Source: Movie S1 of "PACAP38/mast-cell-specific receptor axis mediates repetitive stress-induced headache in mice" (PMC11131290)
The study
The authors use repeated restraint stress (1 h per day for 3 days) or injection of the peptide PACAP38 into the dura, in wild-type mice and mice lacking the mast-cell receptor MrgprB2, and test headache-like behaviour and sensory neuron activity.

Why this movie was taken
If Movie S1, it records a wild-type, unstressed control mouse with no external stimulus. The intact trigeminal ganglion is exposed in a live, anaesthetised Pirt-GCaMP3 mouse. Almost all primary sensory neurons express the calcium sensor GCaMP3 (green, brighter when calcium rises). Single panel, 5x objective, 15 frames; the methods give about 4.5 to 8.79 s per frame. No clock or scale bar is visible.

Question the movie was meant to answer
Do individual ganglion neurons change in brightness during the recording, and if so how many, where and when?

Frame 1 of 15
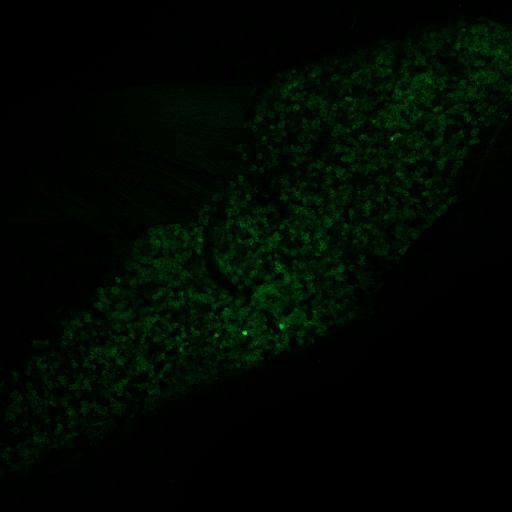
The trigeminal ganglion holds the cell bodies of the sensory neurons that serve the face and the dura, packed together and wrapped by satellite glia that do not carry the sensor. Each neuron sends one axon branch to the periphery and another into the brainstem. Spikes from the periphery can invade the cell body and open voltage-gated calcium channels; calcium then binds GCaMP3, which brightens within a fraction of a second and fades over seconds. At several seconds per frame, this recording reports bouts of firing rather than single spikes. If this is the unstimulated control, it asks how often these neurons fire on their own, the baseline for judging stress or PACAP38.

At this moment nearly all the neurons are at rest: hundreds of cell bodies show a similar low GCaMP3 signal, some as rings because the sensor is largely excluded from the nucleus. Faint parallel axon bundles run into the ganglion's flank, and a curved dark gap between neurons is probably a vessel. Two neurons near the opposite edge stand out clearly. Three weaker cells are also raised to roughly twice their surroundings: one in the other half, one a few cell widths from the brightest neuron, and one farther along that edge. Any of them may be firing, but steadily high calcium in a damaged cell or unusually high sensor expression would look the same in one frame; only a rise or fall can decide.

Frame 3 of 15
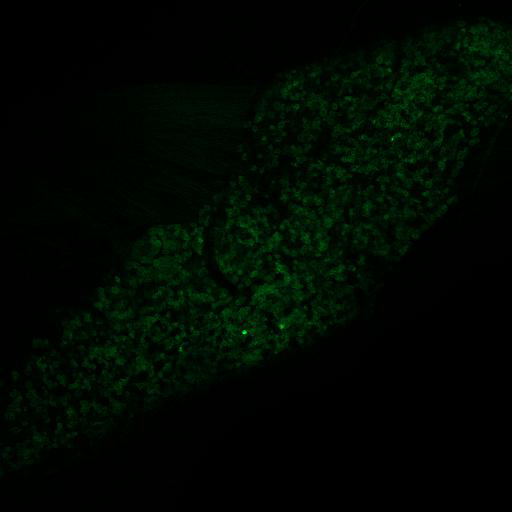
Two neurons in the half with the bright pair change in a way that fits spontaneous firing. A small cell a few cell widths from the brightest neuron, about twice as bright as its surroundings at the start, is at rest one frame later and stays there. A second cell, farther along the edge, is also raised at the start, returns to rest, then rises again in the current frame to about twice its resting GCaMP3 signal. Cells beside them keep their level, so a focus shift is unlikely to explain either. A fall within one frame, about 4.5 to 9 seconds, fits a short spike burst that ends, with membrane pumps, the endoplasmic reticulum and mitochondria clearing calcium from the cell body; the return in the second cell would be another burst.

The two standout neurons behave differently. One is about a fifth dimmer than at the start but still roughly twice as bright as its surroundings, and the brighter one has varied by nearly as much, so neither shows a clear calcium transient. They could be firing continuously, holding high calcium after injury, or expressing more sensor. The weaker spot in the other half also persists. The rest of the population remains at its resting level, so activity so far is sparse and unsynchronised.

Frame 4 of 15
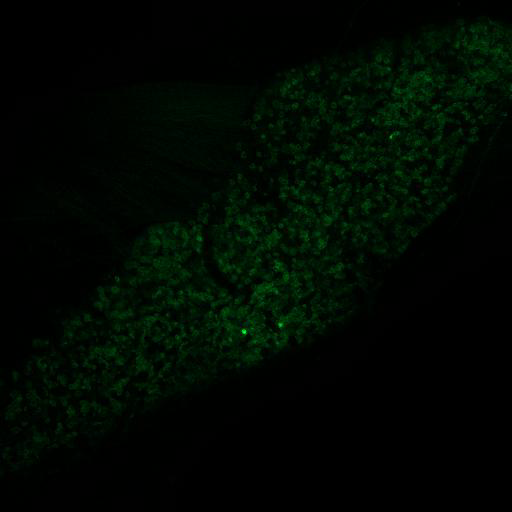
The neuron that rose one frame earlier, farther along the edge from the bright pair, has already returned to rest. It has now been raised twice, with a quiet frame between and before any marked stimulus, which is best explained by short bursts of spontaneous firing with calcium cleared within one frame, about 4.5 to 9 seconds. Spontaneous activity in sensory neurons of uninjured mice has been reported in lumbar ganglia too, in about 10% of neurons (PMC11017743), so its presence alone does not imply injury.

The dimmer of the two standout neurons is slightly brighter and more compact than one frame earlier. Many resting neurons also look crisper and the tissue has shifted slightly, so this cell has probably moved back toward the focal plane, as breathing or pulse can cause in a live ganglion. Its bright neighbour and the weak spot in the other half change only slightly. No resting neuron has clearly switched on, and nothing spreads between neighbours or rises together.

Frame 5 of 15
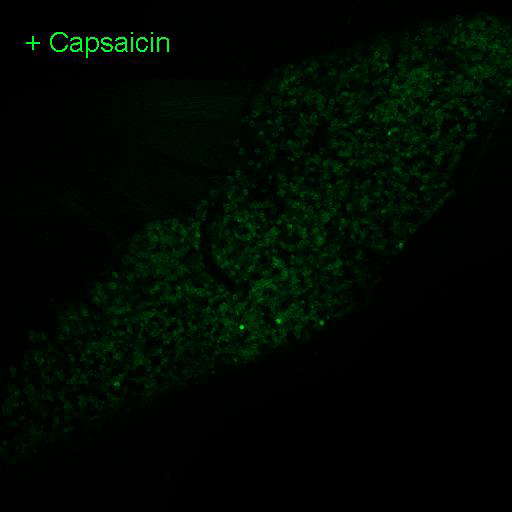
The ganglion is now being challenged with capsaicin, and a few neurons appear to be starting to respond. The on-screen label means this is not a wholly unstimulated recording; the first four frames are a pre-stimulus baseline. Capsaicin opens TRPV1, a cation channel found mainly on small nociceptors. Sodium and calcium entry depolarises them, and calcium in the cell body rises either through spikes arriving from the periphery or directly through TRPV1 if the drug reaches the ganglion. The label does not say where it was applied.

Three scattered cells reach two to three times their resting GCaMP3 signal where none stood out before: two along the edge beyond the bright pair, and one farther off in the same half as that pair. None of them was active in the baseline, and three at once exceeds the at most two raised cells seen in any earlier frame. The tissue has shifted by roughly a small cell body, so focus could contribute and the application itself may have jostled the preparation, but the surrounding neurons did not brighten with them. The original pair stays bright without a clear increase, and most neurons remain at rest. So few responders could reflect early drug arrival, a restricted target or limited TRPV1 expression.

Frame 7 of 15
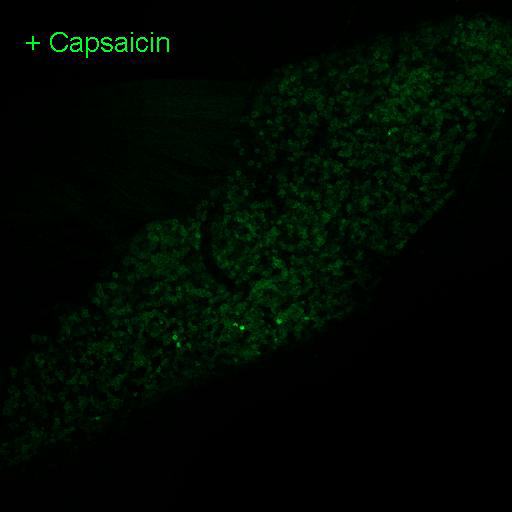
Capsaicin-associated activity is passing through the ganglion mostly as short bursts in different neurons rather than building into a sustained response. Two of the three cells raised earlier return to rest within one frame, and the one farthest along the edge fades more slowly. As they fade, three neurons in the quiet half and about four along the edge brighten, the strongest to more than three times its resting signal. By now the quiet-half cells are back near rest and one edge cell is dimmer, while a close pair, a cell touching one of the bright standing neurons and at least three weaker cells light up. Nearby resting cells change little, so focus alone is unlikely to explain this turnover. One member of the close pair is the neuron that was raised twice before capsaicin; its present rise is more than twice as large, so the drug may be boosting a cell that was already firing.

Most rises last one or two frames, roughly 5 to 18 seconds, consistent with a brief spike burst followed by calcium clearance. In dorsal root ganglion explants bathed in capsaicin, GCaMP3 responses lasted about 4 to 7 minutes (PMC7961361), so drug acting on distant endings at staggered times is plausible here, though spontaneous firing is not excluded. The original bright pair stays bright through this turnover, making injury or high sensor expression likelier than a capsaicin response.

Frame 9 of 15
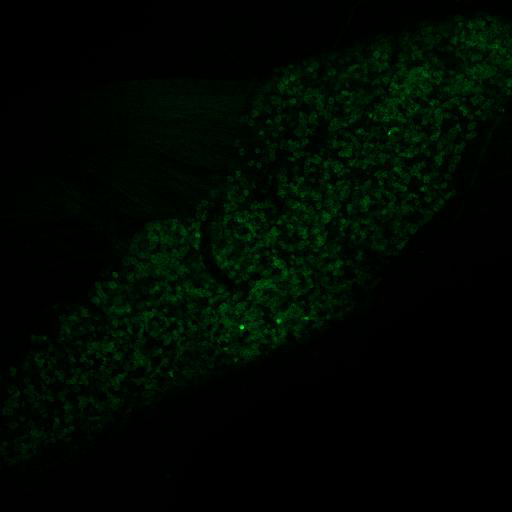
The capsaicin-associated activity is subsiding, but some of the same neurons fire again. One member of the close pair and the cell touching the brightest neuron are back at rest by frame 8, while the capsaicin label is still shown; the other member keeps about a third of its rise in frame 8 and reaches rest in frame 9. Their recovery therefore begins before the marked period ends. Pumps and organelles can clear calcium this quickly once firing slows. TRPV1 desensitisation, in which calcium entry itself weakens the channel, could have stopped the firing; in capsaicin-bathed ganglion explants signals also ended in many neurons before the drug was removed (PMC7961361). A brief or diluted exposure at the endings would do the same.

In frame 9 the label is gone, which does not prove the drug has. An edge neuron beside the bright pair, active in frames 6 and 7 and quiet in frame 8, rises again to about 60% of its first peak, and another edge cell that rose weakly in frame 6 does so too. A second burst means these two cells were not silenced for long, so desensitisation, if it acts, is incomplete in them. The resting population keeps its level, and the original bright pair persists, further weakening a capsaicin explanation for it.

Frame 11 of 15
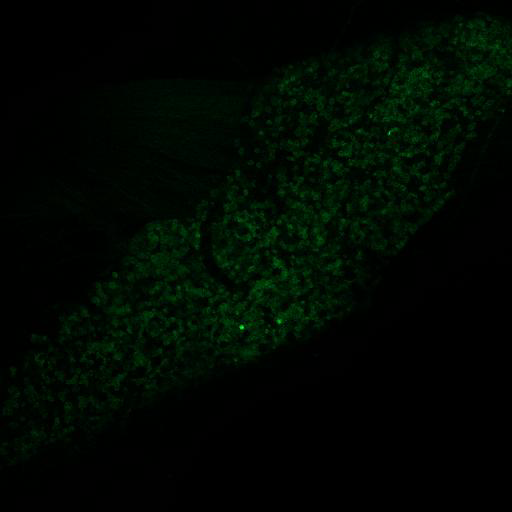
The ganglion is almost back to rest, but single neurons still appear to fire briefly, including one that had already responded. The edge signal beside the constant pair, and another small one farther along that edge, are gone by frame 10. In that frame one member of the close pair that lit up under capsaicin rises a second time, to about twice its resting GCaMP3 signal and 40% of its first rise, and has nearly recovered in the current frame. Its partner stays at rest, so the two need not fire together. One neuron near the far tip of the same half and two weaker candidates elsewhere are also raised in frame 10 and back at rest now. Rise and recovery within about 5 to 18 seconds fit a short spike burst followed by calcium clearance, although a one-frame rise in moving tissue is weak evidence for the fainter cells.

With the capsaicin label gone, this could be residual drug at a few TRPV1-bearing endings or spontaneous firing; the isolated timing does not separate them. Activity is not spreading to neighbouring cells. The constant pair and the weaker spot in the other half persist, which still fits a standing difference in calcium or sensor level better than capsaicin-evoked bursts.

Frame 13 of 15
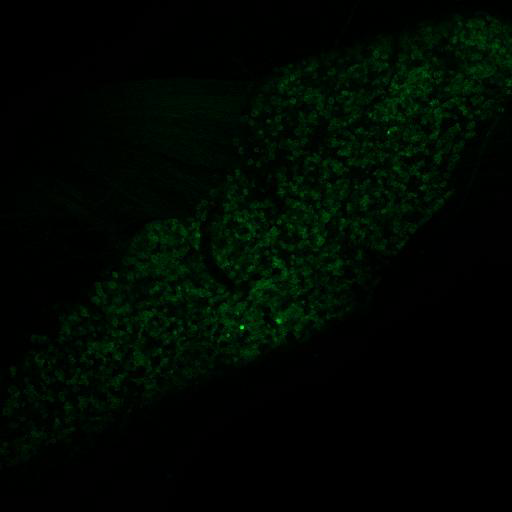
The ganglion remains close to rest, with one clear brief calcium rise in a single neuron and no second wave after the capsaicin period. A cell lying between the constant pair brightens by about three quarters in frame 12 and is back at rest in frame 13, as expected of a short spike burst. Residual capsaicin at a few endings or spontaneous firing could cause it. A cell at the far end of the quieter half also looks raised for one frame, but it lies where tissue is moving in and out of view and I would not count it. In the current frame, another faint spot has appeared beside the brighter member of the pair, too small to call firm.

The pair itself stays bright, as does the weaker spot in the other half, while the surrounding neurons hold their resting level. Nothing suggests a slow build-up of excitability across the ganglion or spread from neuron to neuron, at least at this sampling rate.

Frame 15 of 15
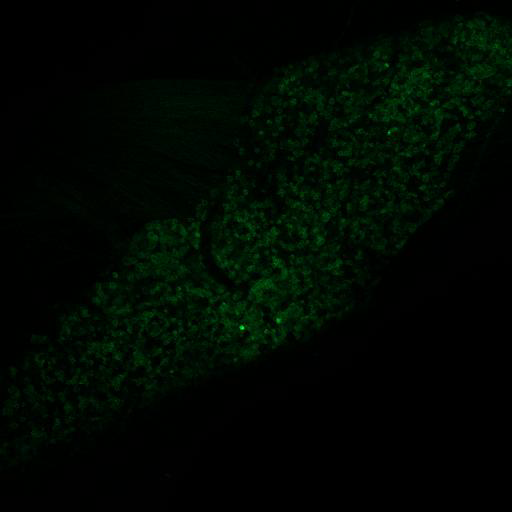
The ganglion ends the recording near rest, with isolated neurons still firing on their own schedule. The faint spot beside the brighter member of the pair fades over the two frames. One cell in the other half, close to the weak standing spot, brightens in frame 14 alone. In the last frame another neuron in that half, toward the flank opposite the pair, shows a raised GCaMP3 signal that had only begun to climb in frame 14. This is the cell that gave the strongest response under the capsaicin label; it has been at rest since, and its new rise is about a third of the first. Its neighbours do not brighten, so a second, weaker spike burst is likely, but the movie ends before its recovery can be seen.

Both members of the constant pair stay bright, with fluctuations no larger than earlier ones, so neither shows a clear calcium transient.

Overall, a small minority of hundreds of neurons changed, mostly briefly and out of step, and a few did so more than once. The rises were several times more frequent during the capsaicin label than before or after it, but without a vehicle control, and with two neurons already active beforehand, the drug's share remains uncertain.

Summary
The trigeminal ganglion contains the cell bodies of sensory neurons serving the face and dura. Firing or TRPV1 opening admits calcium, GCaMP3 brightens, and pumps and organelles then clear the calcium. Times assume 4.5 to 8.79 s per frame. During frames 1–4 (up to about 14–26 s), hundreds of neurons stayed near rest, with two bright cells and a weaker standing spot, but two other neurons were briefly active, one of them twice. A capsaicin label appeared at frame 5 (about 18–35 s), so this is not a wholly unstimulated recording. Through frame 7 (about 27–53 s), small, changing sets of neurons brightened, mostly for one or two frames each, ending with a close pair and a cell beside the brightest neuron. These had largely recovered by frame 8, with the label still on. From frame 9 to frame 15 (about 36–123 s), rises were sparse, and several were repeats in neurons that had already responded. Brief, staggered firing probably explains the turnover, although tissue movement complicates faint changes.

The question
Yes, individual neurons change in brightness. After correcting for movement, about 23 neurons of several hundred rose clearly above their own resting level, while no comparable dips occurred. Two were active in frames 1–4, before capsaicin: one in frame 1 only, the other in frames 1 and 3. Eighteen rose during the label (frames 5–8), fifteen of them by frame 7, scattered along the edge near the bright pair, farther along in the same half and in the quieter half. Counted as rises, there were 3 in the four frames before the label, 20 in the four labelled frames and 8 in the seven after. Eight neurons were active after the label, four of which had responded during it. The count depends on the detection threshold; a lower one gives about 33 neurons. The excess fits a capsaicin effect, but one short baseline without a vehicle control cannot prove that the drug caused each rise.

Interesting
First, most responders took turns and recovered within seconds, whereas neurons in capsaicin-bathed dorsal root ganglion explants stayed bright for about 4 to 7 minutes (PMC7961361). Staggered arrival at distant endings or brief exposure could explain this; handling during application might add mechanical input, since the tissue shifted as the label appeared. The turnover is well supported, its cause is not. Faster imaging with vehicle, a TRPV1 blocker and a known application site would test it.

Second, the close pair lit up together in frame 7, yet its members also acted separately: one fired alone before capsaicin, the other rose alone in frame 10. That argues against tight coupling through satellite glia, whose communication increases after injury or inflammation in other studies (PMC8909456). A shared peripheral target is another possibility; in neonatal trigeminal ganglia correlated pairs tend to lie close together (PMC9522796). Confidence is low with so few cells. Testing whether neighbours co-activate more often than chance, with and without a gap-junction blocker, would help.

Third, four neurons that responded under the label rose again after it, usually more weakly, including the strongest responder in the last frame. Partial TRPV1 desensitisation, waning drug or cells that fire repeatedly on their own would all fit. In another, unlabelled recording of this study, scattered neurons also flicker on and off, so repeats alone do not show a lasting drug effect. A longer baseline in the same neurons would separate these.

Fourth, two neurons stayed bright throughout. They may hold high calcium after damage, fire continuously or express more sensor. The persistence is clear, the cause unknown. A calcium-independent reference protein, an injury dye and blocking spikes with a sodium-channel inhibitor could separate these.

